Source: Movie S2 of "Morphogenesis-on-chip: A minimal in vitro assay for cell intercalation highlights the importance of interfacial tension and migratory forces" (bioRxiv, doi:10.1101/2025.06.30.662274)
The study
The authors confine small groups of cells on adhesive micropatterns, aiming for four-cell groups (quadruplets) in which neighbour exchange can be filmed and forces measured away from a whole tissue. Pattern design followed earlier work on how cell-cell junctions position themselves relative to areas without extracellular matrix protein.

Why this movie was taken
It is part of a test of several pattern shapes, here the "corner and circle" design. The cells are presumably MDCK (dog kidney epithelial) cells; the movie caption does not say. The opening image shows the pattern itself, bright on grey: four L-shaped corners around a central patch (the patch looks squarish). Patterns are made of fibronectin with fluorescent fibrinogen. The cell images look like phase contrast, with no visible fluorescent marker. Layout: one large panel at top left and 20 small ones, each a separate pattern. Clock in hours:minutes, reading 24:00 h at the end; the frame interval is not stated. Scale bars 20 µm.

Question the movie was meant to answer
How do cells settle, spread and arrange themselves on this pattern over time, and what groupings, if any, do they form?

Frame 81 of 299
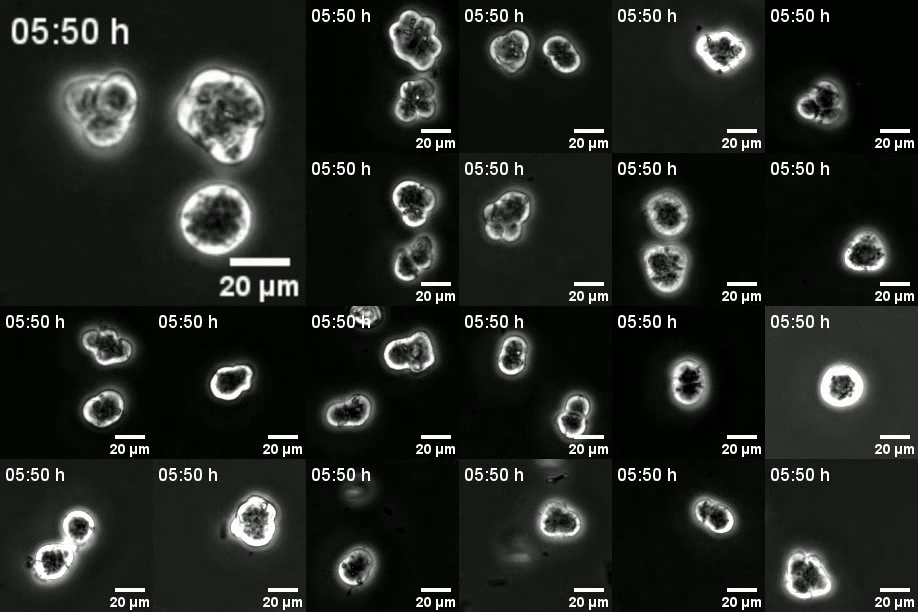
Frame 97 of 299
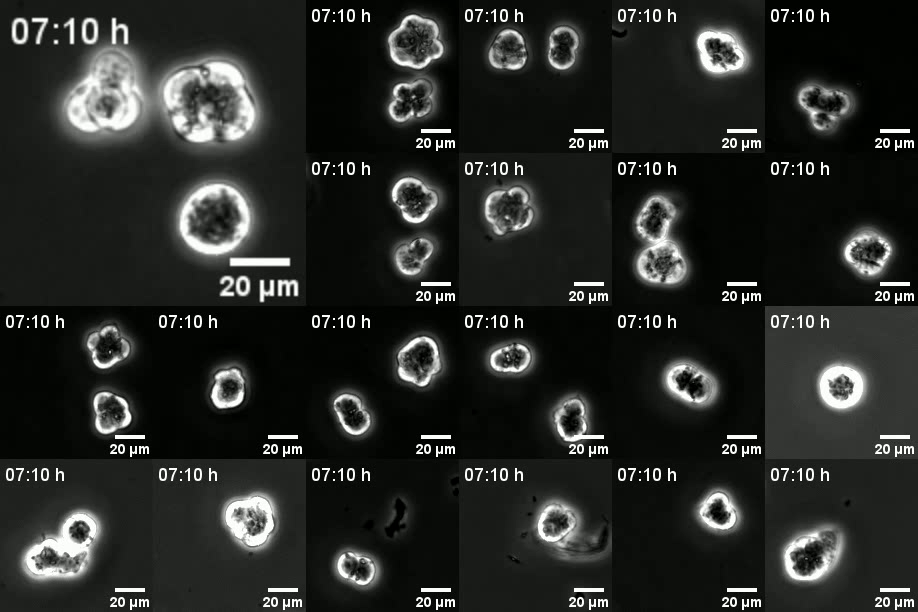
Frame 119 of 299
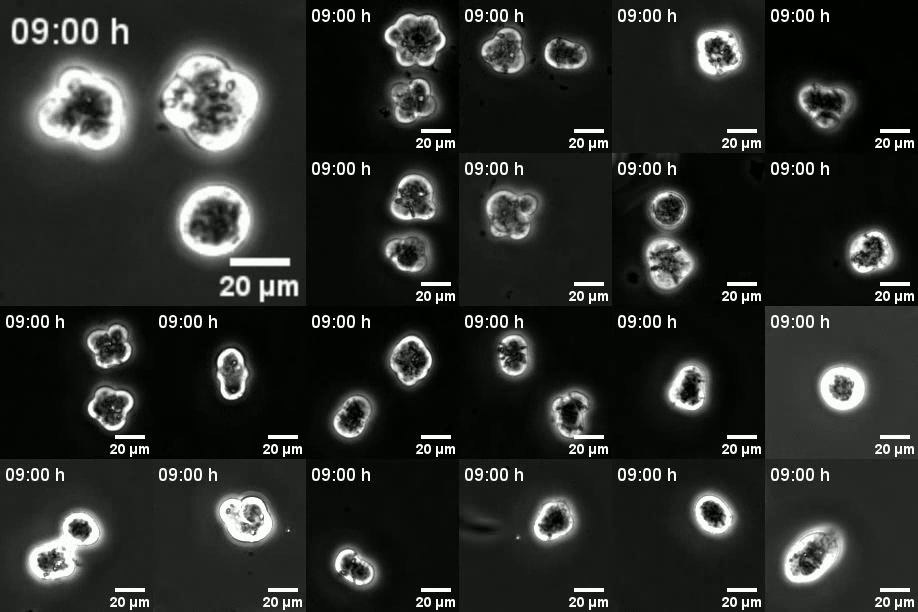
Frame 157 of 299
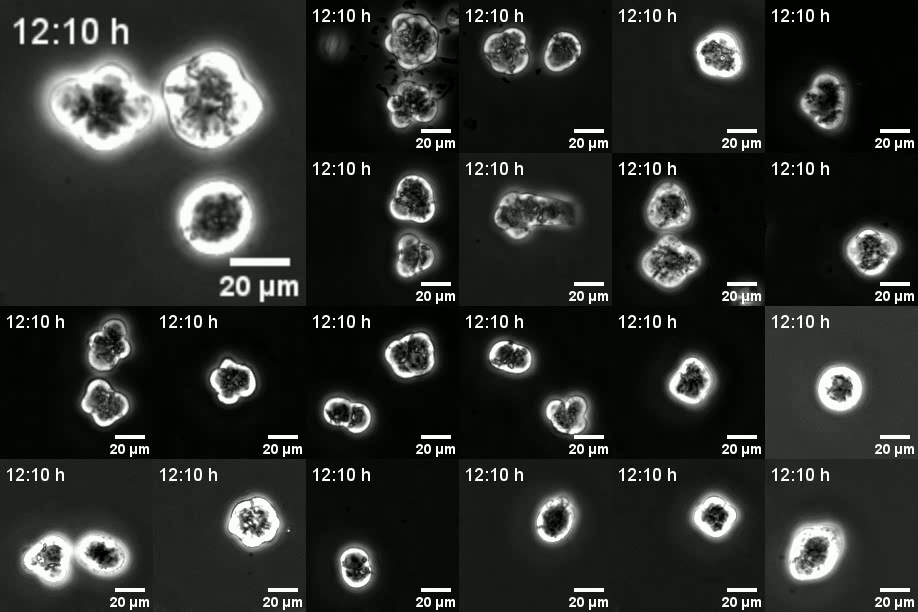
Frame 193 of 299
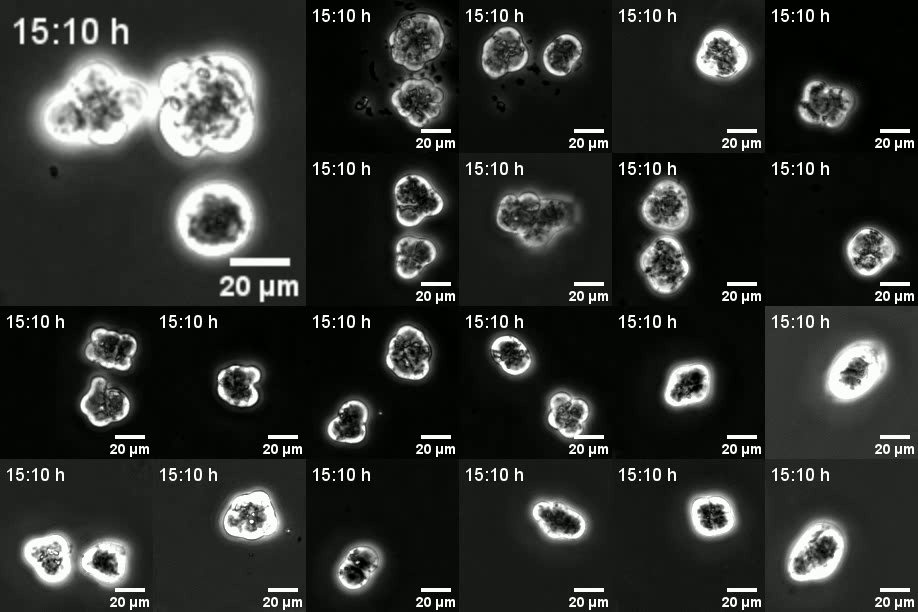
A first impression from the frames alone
A clump that sat unspread for ten hours crosses a bare gap to a second corner within about half an hour. Frames: at 09:45 the clump is compact and lobed. At 10:30 a dim, straight-sided, weakly haloed extension reaches the neighbouring corner, and it is still there at 11:10 and 12:10. The notes place a small dark body and a thin neck ahead of it at 10:10-10:20. Established: thin protrusions can find matrix across non-adhesive gaps before the cell body follows. Inference: long waiting followed by fast crossing suggests that finding the next adhesive area is the rare step and that advance is quick once it is gripped. The limit would then be search, not a general inability to spread. Loose debris landing between clump and corner could also have helped.

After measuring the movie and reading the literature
Rounded cell clump suddenly reaches a second anchor
A rounded clump of presumed dog kidney cells sat mostly on one sticky corner for ten hours, then sent a thin flat tip onto the next corner and followed it within about 20 minutes; why it waited is not settled.

First the limits. These movies contain no adhesion or height imaging and no gap series, so why the clump waited is untested; the one test that could be run across panels supported my reading in 1 of 3 informative panels.

On this pattern four fibronectin corners and a central patch are separated by PEG-coated glass. Many clumps are still rounded at 24:00, while cells on connected patterns in Movies S1 and S4 are spread from the first image.

The reported event is real, in one clump followed frame by frame. A lobed clump sits largely on the upper-left corner until 10:05. At 10:10 a small dark, flat body appears just ahead of it. It moves outward at about 1.1-1.2 µm/min, tied to the clump by a neck, onto the upper-right corner. The bright edge follows, advancing about 20 µm by 10:30, then holds. A thin sheet remains, ending on the printed corner. Specks here are just as dark but mostly vanish within one frame; debris or a free cell is unlikely.

The gap was smaller than reported. The printed arms are 16.7 µm apart, but the clump overhung most of this: its edge was 8-9 µm away just before crossing, and mostly 6-8 µm away from 08:15 to 09:25 without crossing. In 67 of 80 earlier frames it was no farther than in the frame before the event. For this clump, projected distance alone did not set the moment. That suggests the slow step is starting a flat protrusion that can grip. Against this, two other clumps advanced when unusually near (0 of 39 and 9 of 98 earlier frames as close), overhanging lobes may not touch glass, and a brief dark tip at 08:50 could be a failed search. I hold onset and search about equally likely.

Three other panels of 21, picked by eye, show abrupt advances with dark flat material on the target at the first frame (one could be a speck). In one panel of Movie S3 a clump held a corner until 14:30 and had two arms along the fibronectin diagonal by 14:45. No systematic count succeeded.

The paper says only that this design lacked connected spreading area. Thin contact followed by a broad sheet across 6-8 µm gaps is known in endothelial cells, and crossing probability falling with barrier width in a breast cancer line. What is left is one example of a long rounded wait and a fast crossing in a clump: a lead.

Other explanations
Search or distance limit (first reader's form): a protrusion rarely finds distant matrix. 0.4 as main limit. For: sudden success; one possible failed tip at 08:50; R4c6 and R4c1 advanced when unusually near. Against: this clump's long nearer approaches and constant overlap with the patch. The needed test, waiting time against gap width, cannot be run here.
Growth or division until large enough: about 0.15 as sole cause. For: mask area up about 35%. Against: spells as near as 6-8 µm occurred from about 03:25.
Debris landing between clump and corner: about 0.05. For: specks are common, some match in the next frame. Against: tip is tethered, advances three frames, is followed by a sheet.
Clump tipping over as sole cause: about 0.05. For: mask centroid shifts right. Against: dark flat tip precedes the bright body.
Free-cell arrival and fusion: about 0.03. Against: nothing seen there at 10:05 and the sheet grows from the clump.
Time gap, splice, focus or drift: about 0.01. Clock continuous, background 23-25 throughout.

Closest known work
Nearest, opened by passages: PMC7511357. HUVEC on fibronectin stripes with PLL-PEG gaps: at 6-8 µm cells often extended filopodia, touched the next stripe, then expanded a broad protrusion; at 10-16 µm they often failed and blebbed. Same: thin contact first, then sheet; similar residual gap. Differs: single endothelial cells, measured over about an hour, no ten-hour rounded wait.
PMC4886529 (opened by passages): MDA-MB-436 cells meeting PEG barriers; transit probability falls exponentially with width (8.3 µm), linked to lamellipodium reach (11.8 µm); exponential run and rest times. Same: crossing as a chance event set by protrusion reach, essentially the first reader's idea. Differs: polarised single cells in lanes.
PMC7357833 (abstract only): gap avoidance on fibronectin lines. PMC11285874 (abstract only): aggregate spreading on micropatterns.
Left as new: only the example, a rounded epithelial clump waiting hours near a second element and then crossing in minutes; no openly licensed paper on this was found in the searches made.

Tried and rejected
Distance test across panels: supports onset control in R2c2 (67 of 80), goes against it in R4c6 (0 of 39) and mostly in R4c1 (9 of 98), uninformative in R3c6 because the halo reaches the target throughout. A first automatic search for persistent dark tips in all 21 panels missed the visible event, so its negatives do not count; a second was swamped by halo and corner noise in the large panel and its output was cut off, not used. So there is no systematic count of crossings or failed tips. The panel-specific version found the event, but after the event it also flags many persisting objects (123 of 200, not classified). Area comparison across patterns (median about 1200 µm² in S2 against 2500-3000 µm² in S1, S3, S4 near time zero) includes halo and cell number and is only context.

